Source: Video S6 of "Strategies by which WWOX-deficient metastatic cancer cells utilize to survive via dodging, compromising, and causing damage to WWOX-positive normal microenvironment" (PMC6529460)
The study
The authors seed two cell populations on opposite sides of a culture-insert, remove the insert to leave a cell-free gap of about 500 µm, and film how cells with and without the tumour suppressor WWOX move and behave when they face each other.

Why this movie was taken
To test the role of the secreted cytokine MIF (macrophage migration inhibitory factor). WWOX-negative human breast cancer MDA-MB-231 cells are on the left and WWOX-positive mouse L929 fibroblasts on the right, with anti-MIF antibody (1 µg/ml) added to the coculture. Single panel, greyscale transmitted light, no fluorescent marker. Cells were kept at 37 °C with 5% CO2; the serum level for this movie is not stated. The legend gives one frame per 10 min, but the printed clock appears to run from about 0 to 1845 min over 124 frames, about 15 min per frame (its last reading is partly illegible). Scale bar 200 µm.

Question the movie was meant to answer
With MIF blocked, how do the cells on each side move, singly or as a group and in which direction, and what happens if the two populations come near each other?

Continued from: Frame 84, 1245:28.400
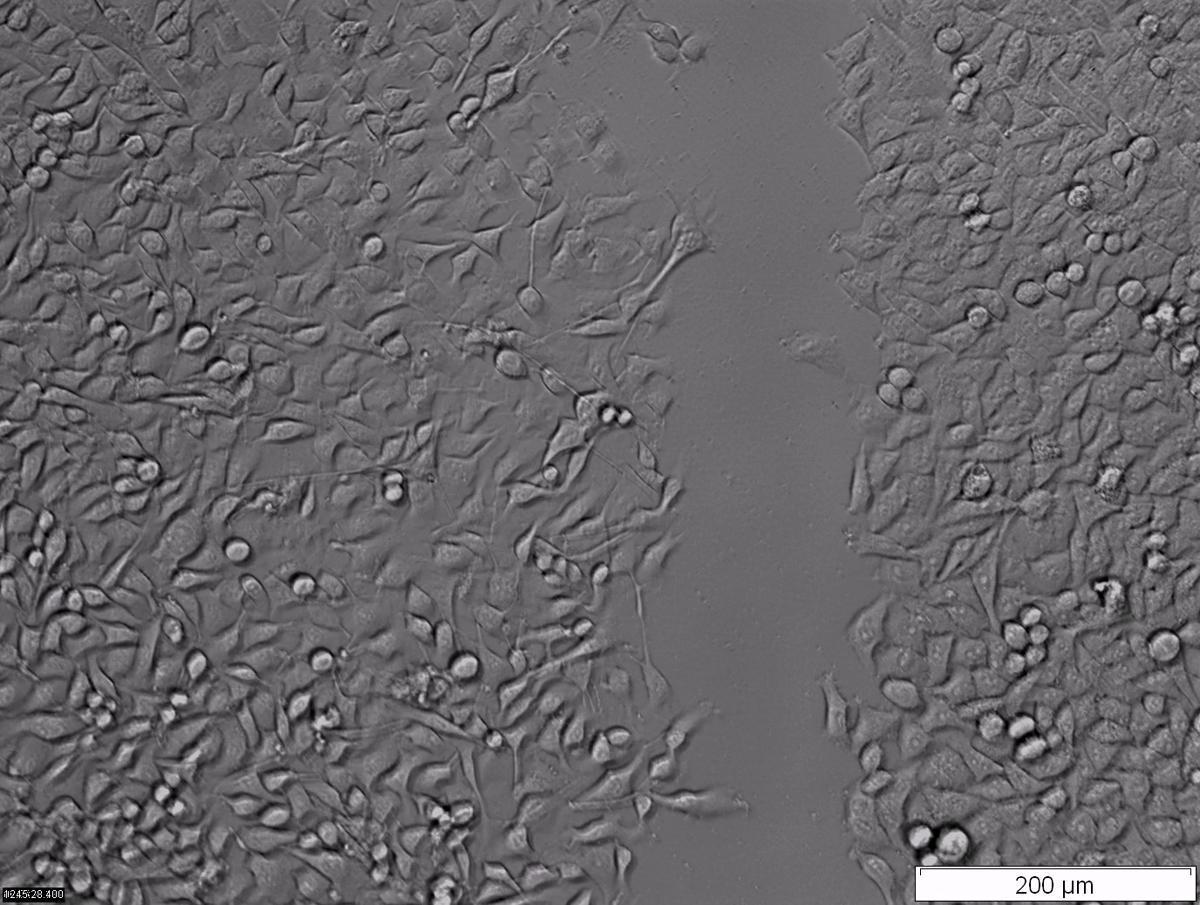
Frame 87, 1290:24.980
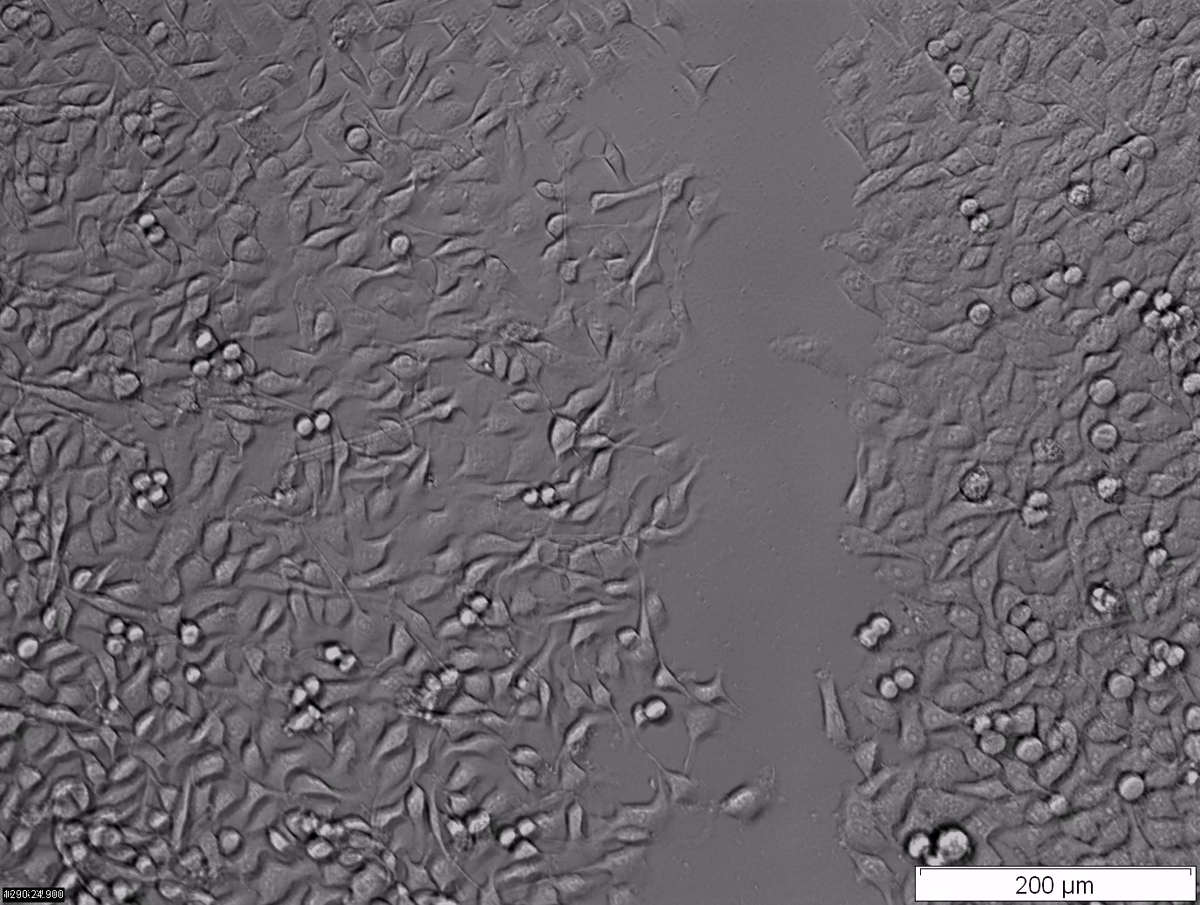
The WWOX-negative cancer cells gain ground by recruiting new leaders over about 45 min. Low in the gap, the tapered leader stretches further, then in the last 15 min shortens into a compact oval cell, its body about 40 µm ahead of where it began. Its rear has probably released, leaving it almost isolated, though it could instead be starting mitotic rounding. Just above, an elongated front cell gathers itself into a splayed new leader whose edge is about 15 µm further on, while the spindle cell behind it hardly moves. At the top, the respreading daughters elongate and one pushes a further 20 µm or so, so division there has supplied a forward-moving cell.

The WWOX-positive fibroblasts' three smooth bodies flatten into the sheet within about 30 min, so these daughters survive at first. Two edge cells round up within 15 min and become ordinary pairs, briefly opening a notch, while the margin otherwise holds.

The nearest cells are about 55 µm apart, without visible attraction or avoidance.

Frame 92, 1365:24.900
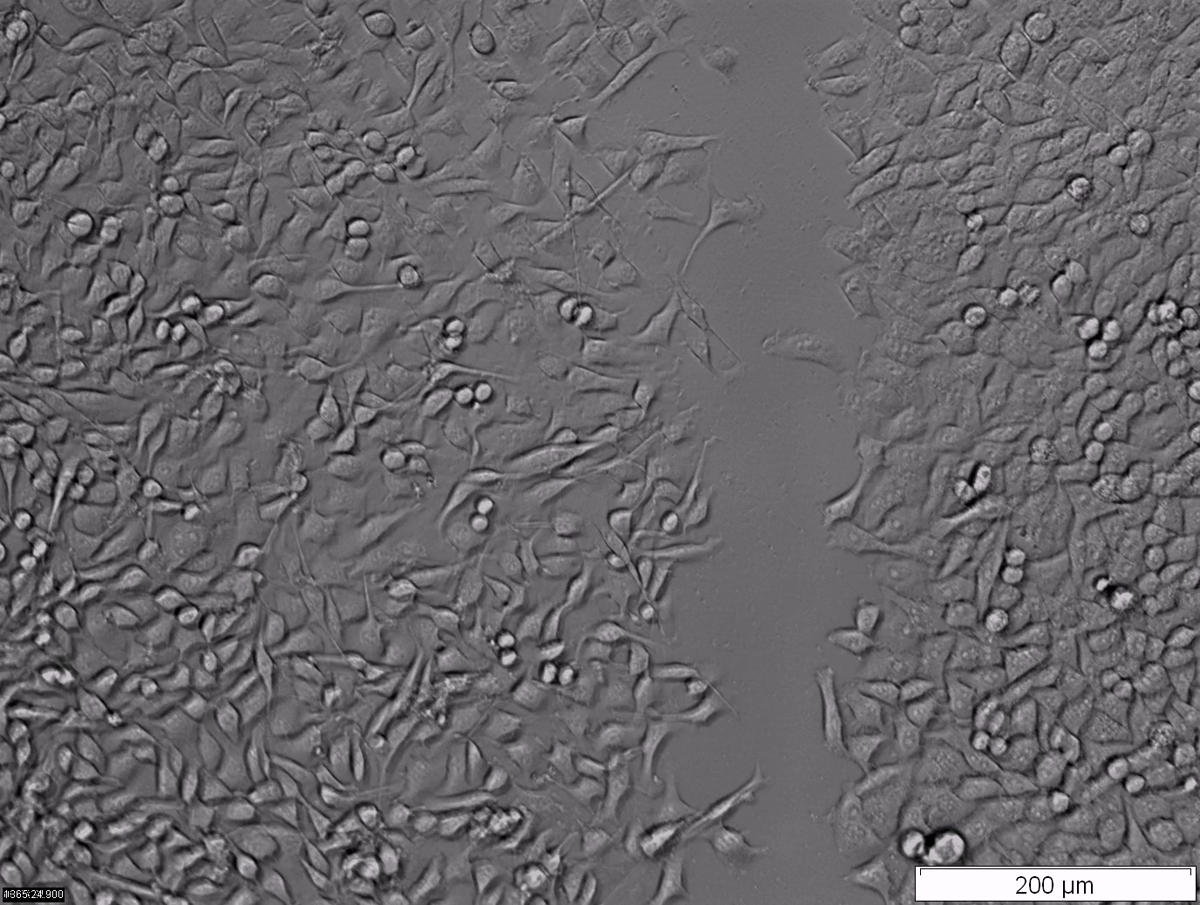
The WWOX-negative cancer cells bring thin processes almost within reach of the WWOX-positive fibroblasts, but new leaders still come and go. Over about 75 min, the upper leader splays and gains roughly 20 µm. Just below it, slender edge processes reach to within about 20–25 µm of the fibroblast scout, which creeps forward slightly. Neither visibly turns or retreats, and there is no clear contact.

Low in the gap, the compact oval cell re-elongates within about 30 min without becoming a pair, so retraction fits better than mitotic entry. It makes little net progress as neighbours catch up. At the top, the leader born of the recent division rounds up, then lies flatter with bare substrate behind it, probably detached.

Rounded clusters behind the cancer front flatten, returning daughters to the crawling population. Fibroblast edge pairs also respread, filling the notch without advancing their margin; the bright bodies at its lower end remain rounded, favouring stalled division or death.

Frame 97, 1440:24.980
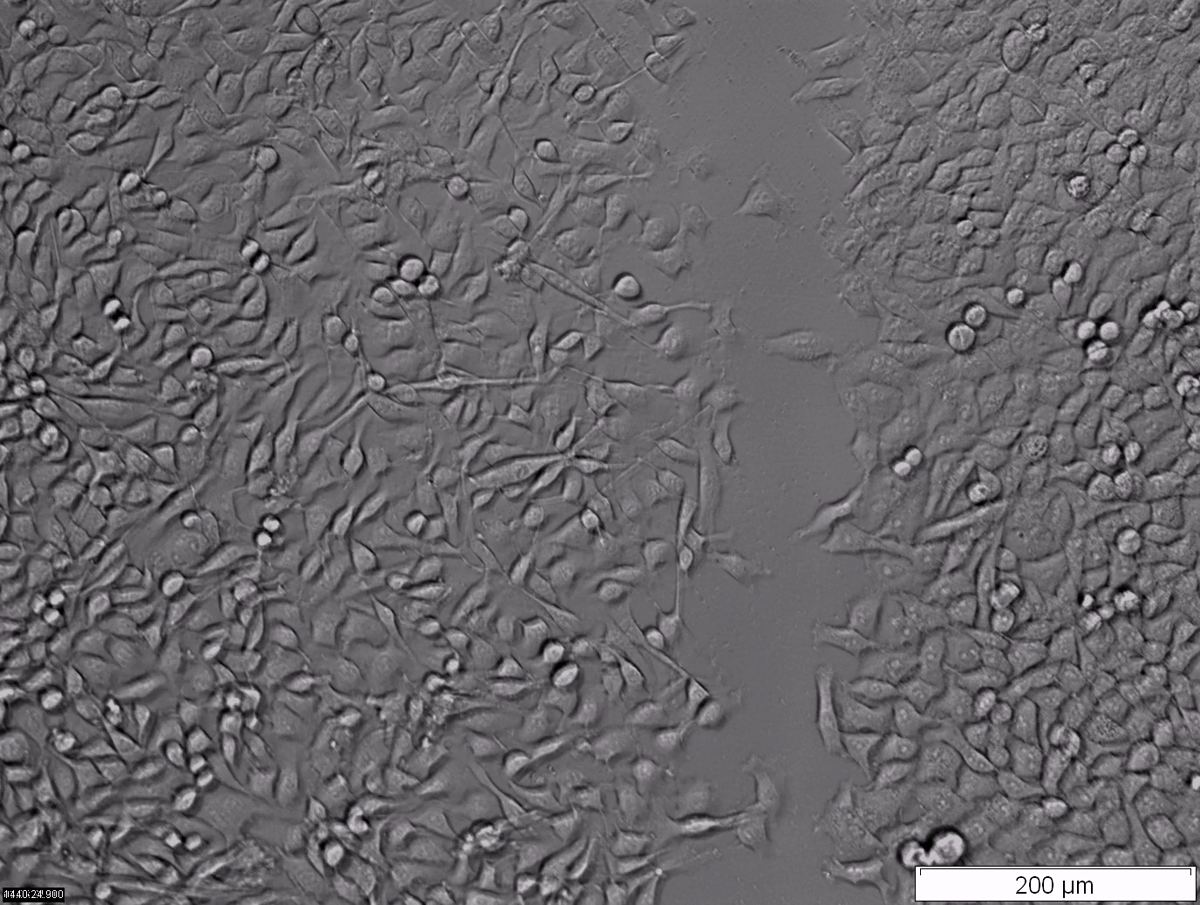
The WWOX-negative cancer cells release their first convincing breakaway and nearly meet the WWOX-positive fibroblasts. Over 75 min the upper leader pulls in its long rear and compacts into a small triangular cell, with bare substrate behind it and only about 20 µm gained. Its traction has probably overcome weak adhesion to its neighbours, so this single cell now moves separately from a front that otherwise stays collective.

At the top, the probably detached leader does the opposite: it backs up by about 25 µm and rejoins its own sheet, although the fibroblasts are still far beyond reach. This is the clearest backward move by a single cell so far; contact cannot explain it, and weak remaining attachment or random reorientation could.

Just below the breakaway, a cancer cell's process reaches the fibroblast scout's tip, or very nearly, at about 45 min; a gap of about 20 µm is visible at the end. The scout stays put. Contact inhibition could explain the separation, but so could ordinary retraction. Lower down, new leaders come within about 25 µm of the fibroblasts.

Well behind the cancer front, several cells round and become pairs within 15–30 min, typical of mitosis. The fibroblasts divide too, and a few edge cells protrude roughly 15–20 µm.

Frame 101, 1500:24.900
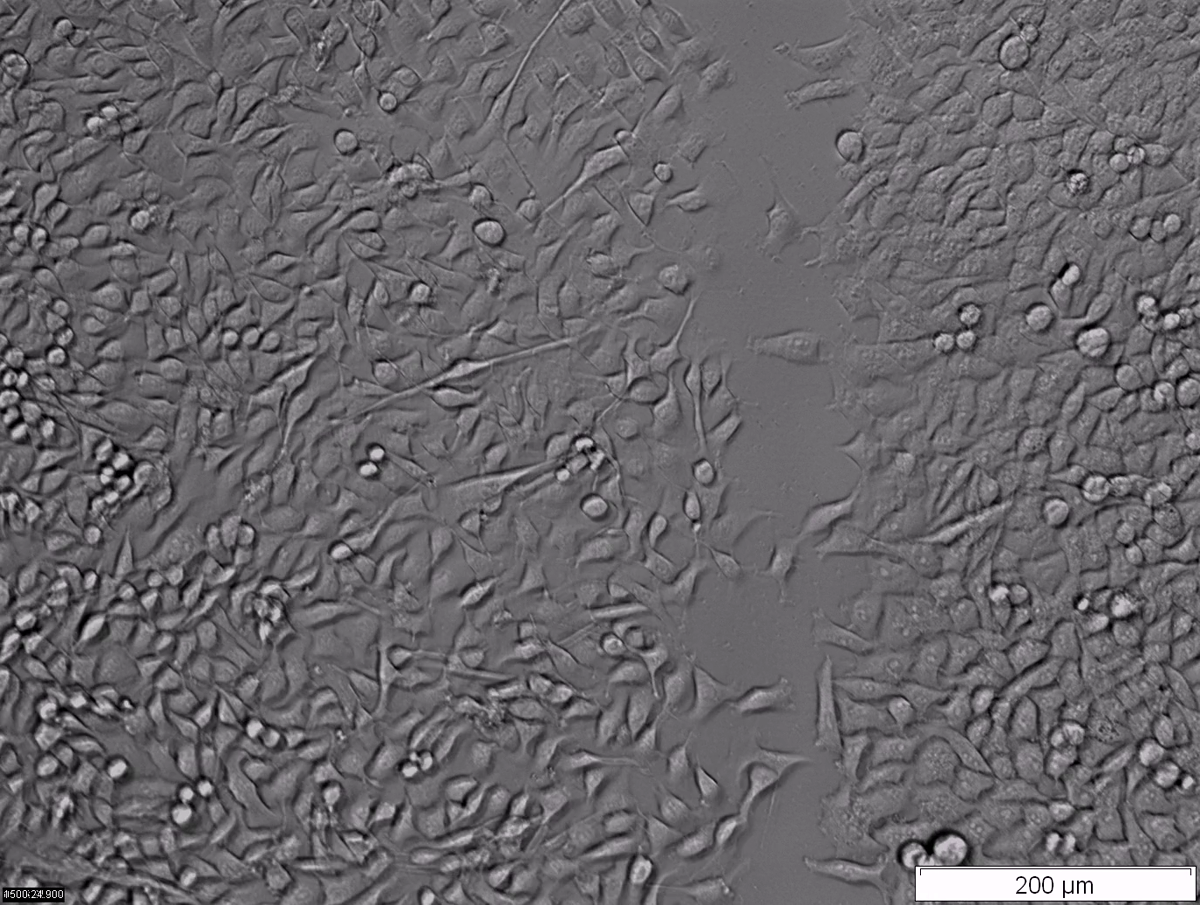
The WWOX-negative cancer cells send out more single invaders, which come very close to the WWOX-positive fibroblasts without merging with them. The upper breakaway stays detached, re-elongates and crawls about 20 µm over the hour, its process ending roughly 10 µm from fibroblast edge protrusions. Lower down, a second cell leaves the front and moves steadily some 35 µm, briefly compacting before it stretches again. Two other leaders end within about 10–15 µm of fibroblasts, and actual contact cannot be resolved. None of these visibly turns back, which argues against long-range repulsion.

Beside the scout, however, a cancer cell touches or all but touches its tip again at about 15 min, and over the next half hour the cancer edge there falls back to about 35 µm away while the scout holds its place. Retreat after contact is possible, but nearby cells also round up, so retraction or mitotic rounding could explain it.

Behind the front, cells round, become pairs within 15 min and begin respreading about 30 min later. The fibroblasts still hold their margin, where one large cell has just rounded, perhaps entering mitosis. Deeper in the sheet, three bright bodies that lay together seem to join into one large round body by about 45 min, as if their separation had failed.

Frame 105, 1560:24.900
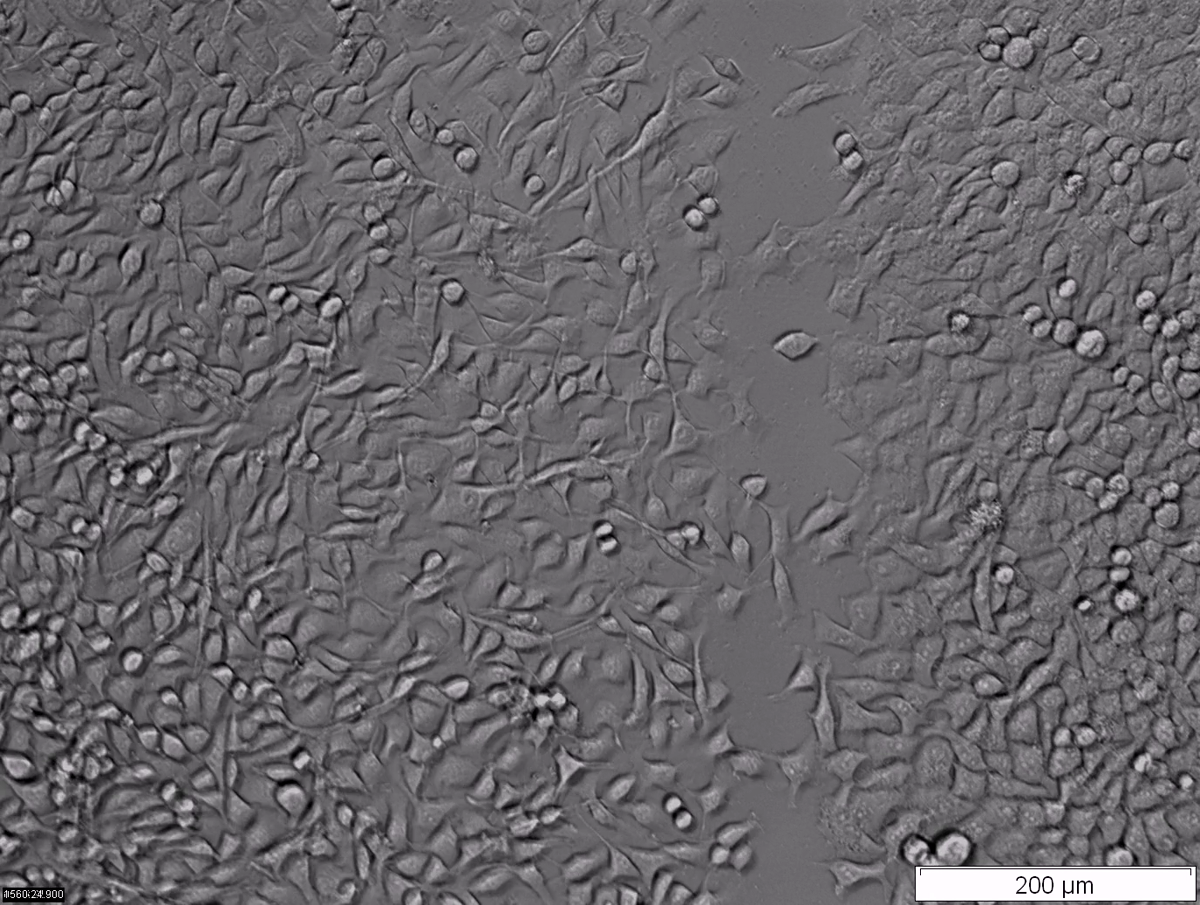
The WWOX-negative cancer cells now reach the WWOX-positive fibroblasts at several points, and the two populations meet without visibly mixing. The lower breakaway crawls roughly 25 µm and settles against, or almost against, a spindle fibroblast, while a splayed leader below it comes within a few micrometres of the margin. Between them and the scout, another cancer cell elongates parallel to the fibroblast edge rather than into it; local contact guidance or avoidance could explain this, but so could ordinary reorientation. The upper breakaway flattens and sends thin processes toward the sheet. Fibroblasts do not retreat.

The fibroblast scout, stretched for hours, compacts within about 15 min and now has bare substrate around it. It has probably released its rear or begun mitotic rounding. The large rounded edge fibroblast becomes a pair after about 45 min, confirming mitosis, and a cancer cell at the upper front does the same. Within the fibroblast sheet, one cell now has a spiky, blebbed surface, perhaps dying.

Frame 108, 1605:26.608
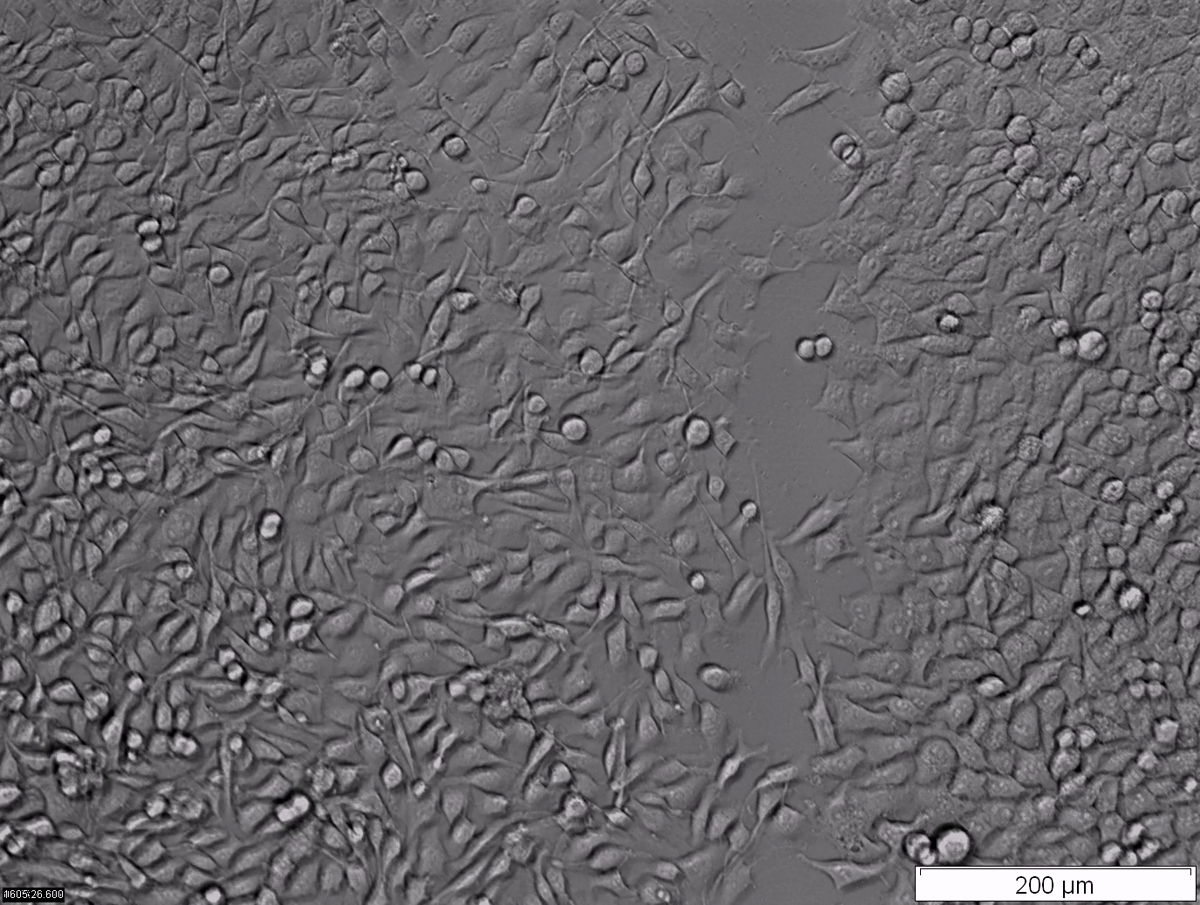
The WWOX-positive fibroblast scout was entering mitosis when it compacted. It is round within 15 min and a clear pair by 45 min, so division, rather than rear release alone, ended its long stretched state. As it rounds it shifts roughly 10 µm toward its own sheet, perhaps pulled by remaining attachments, so this needs no repulsion from the cancer cells.

The WWOX-negative cancer cells mostly consolidate their close approach. The upper breakaway stays thin and flat, touching or nearly touching the fibroblasts, while the lower spindle cell elongates alongside their edge. Neither visibly enters the sheet or retreats. The upper front pair respreads within about 30 min, but a splayed leader below it rounds in the last 15 min, so division again interrupts crawling locally.

Behind the front, a large cancer cell rounds and divides within about 45 min. Two large bodies round up together inside the fibroblast margin, while the spiky fibroblast contracts into a rough, compact body, strengthening the case for death.

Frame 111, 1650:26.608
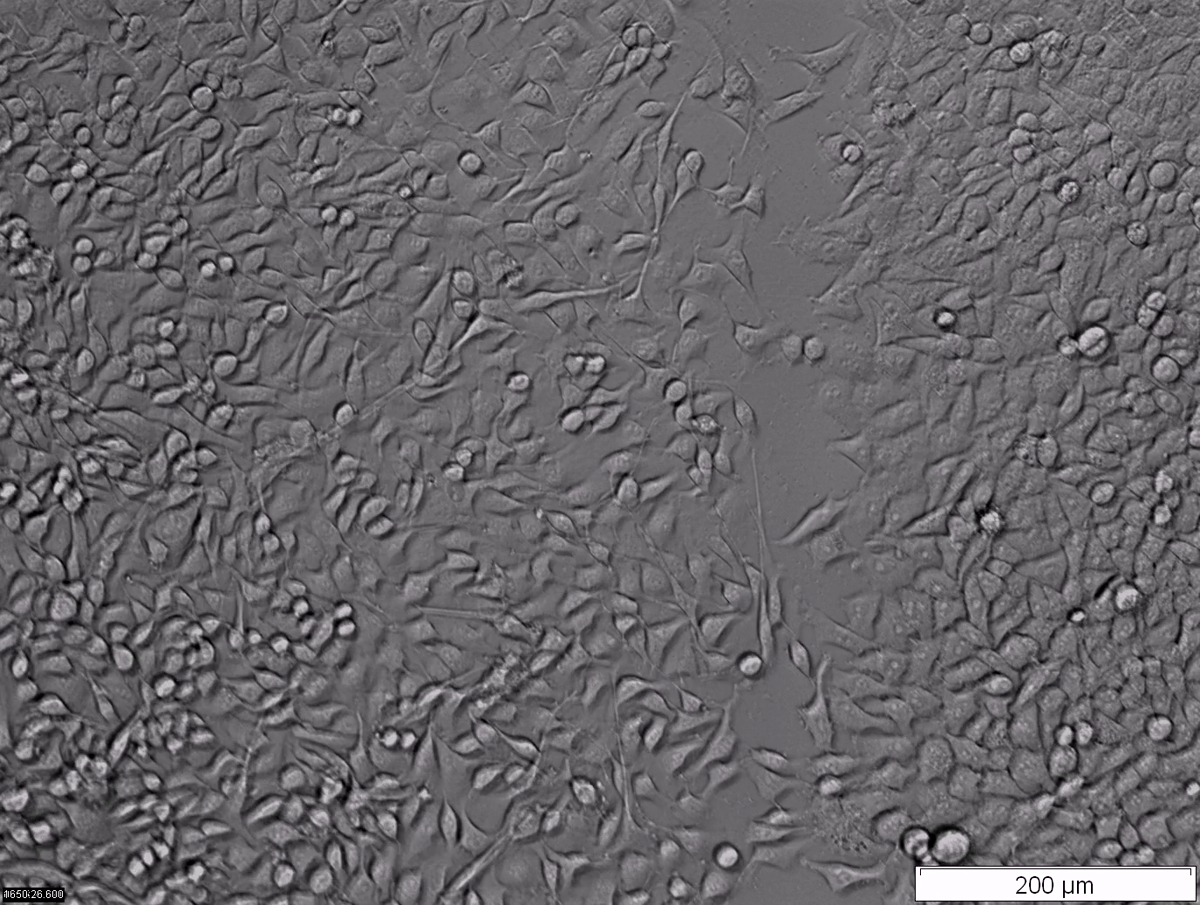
The WWOX-negative cancer front stays within reach of the WWOX-positive fibroblasts without crossing into their sheet, and contacts prove reversible. The upper breakaway, which touched or nearly touched the fibroblasts, now lies about 30–40 µm from them with bare substrate between. Contact-induced retraction is possible, but so is ordinary loss of a thin protrusion. Just below, another cancer cell stretches a process to, or almost to, the scout's daughters as they start to flatten, so the cancer cells are not uniformly avoiding fibroblasts. Lower down, the front cells lie along the gap, and one elongated cell keeps a very long, thin process parallel to the fibroblast edge.

The splayed leader that rounded last time is a pair within 15 min, confirming mitosis; its neighbourhood remains crowded with small cells. Lower in the gap, an oval cancer cell rounds up, perhaps to divide.

The fibroblasts' two large bodies give way to several smaller ones by about 30 min, then mostly flatten, favouring division over death. The spiky fibroblast never respreads, which still points to death.

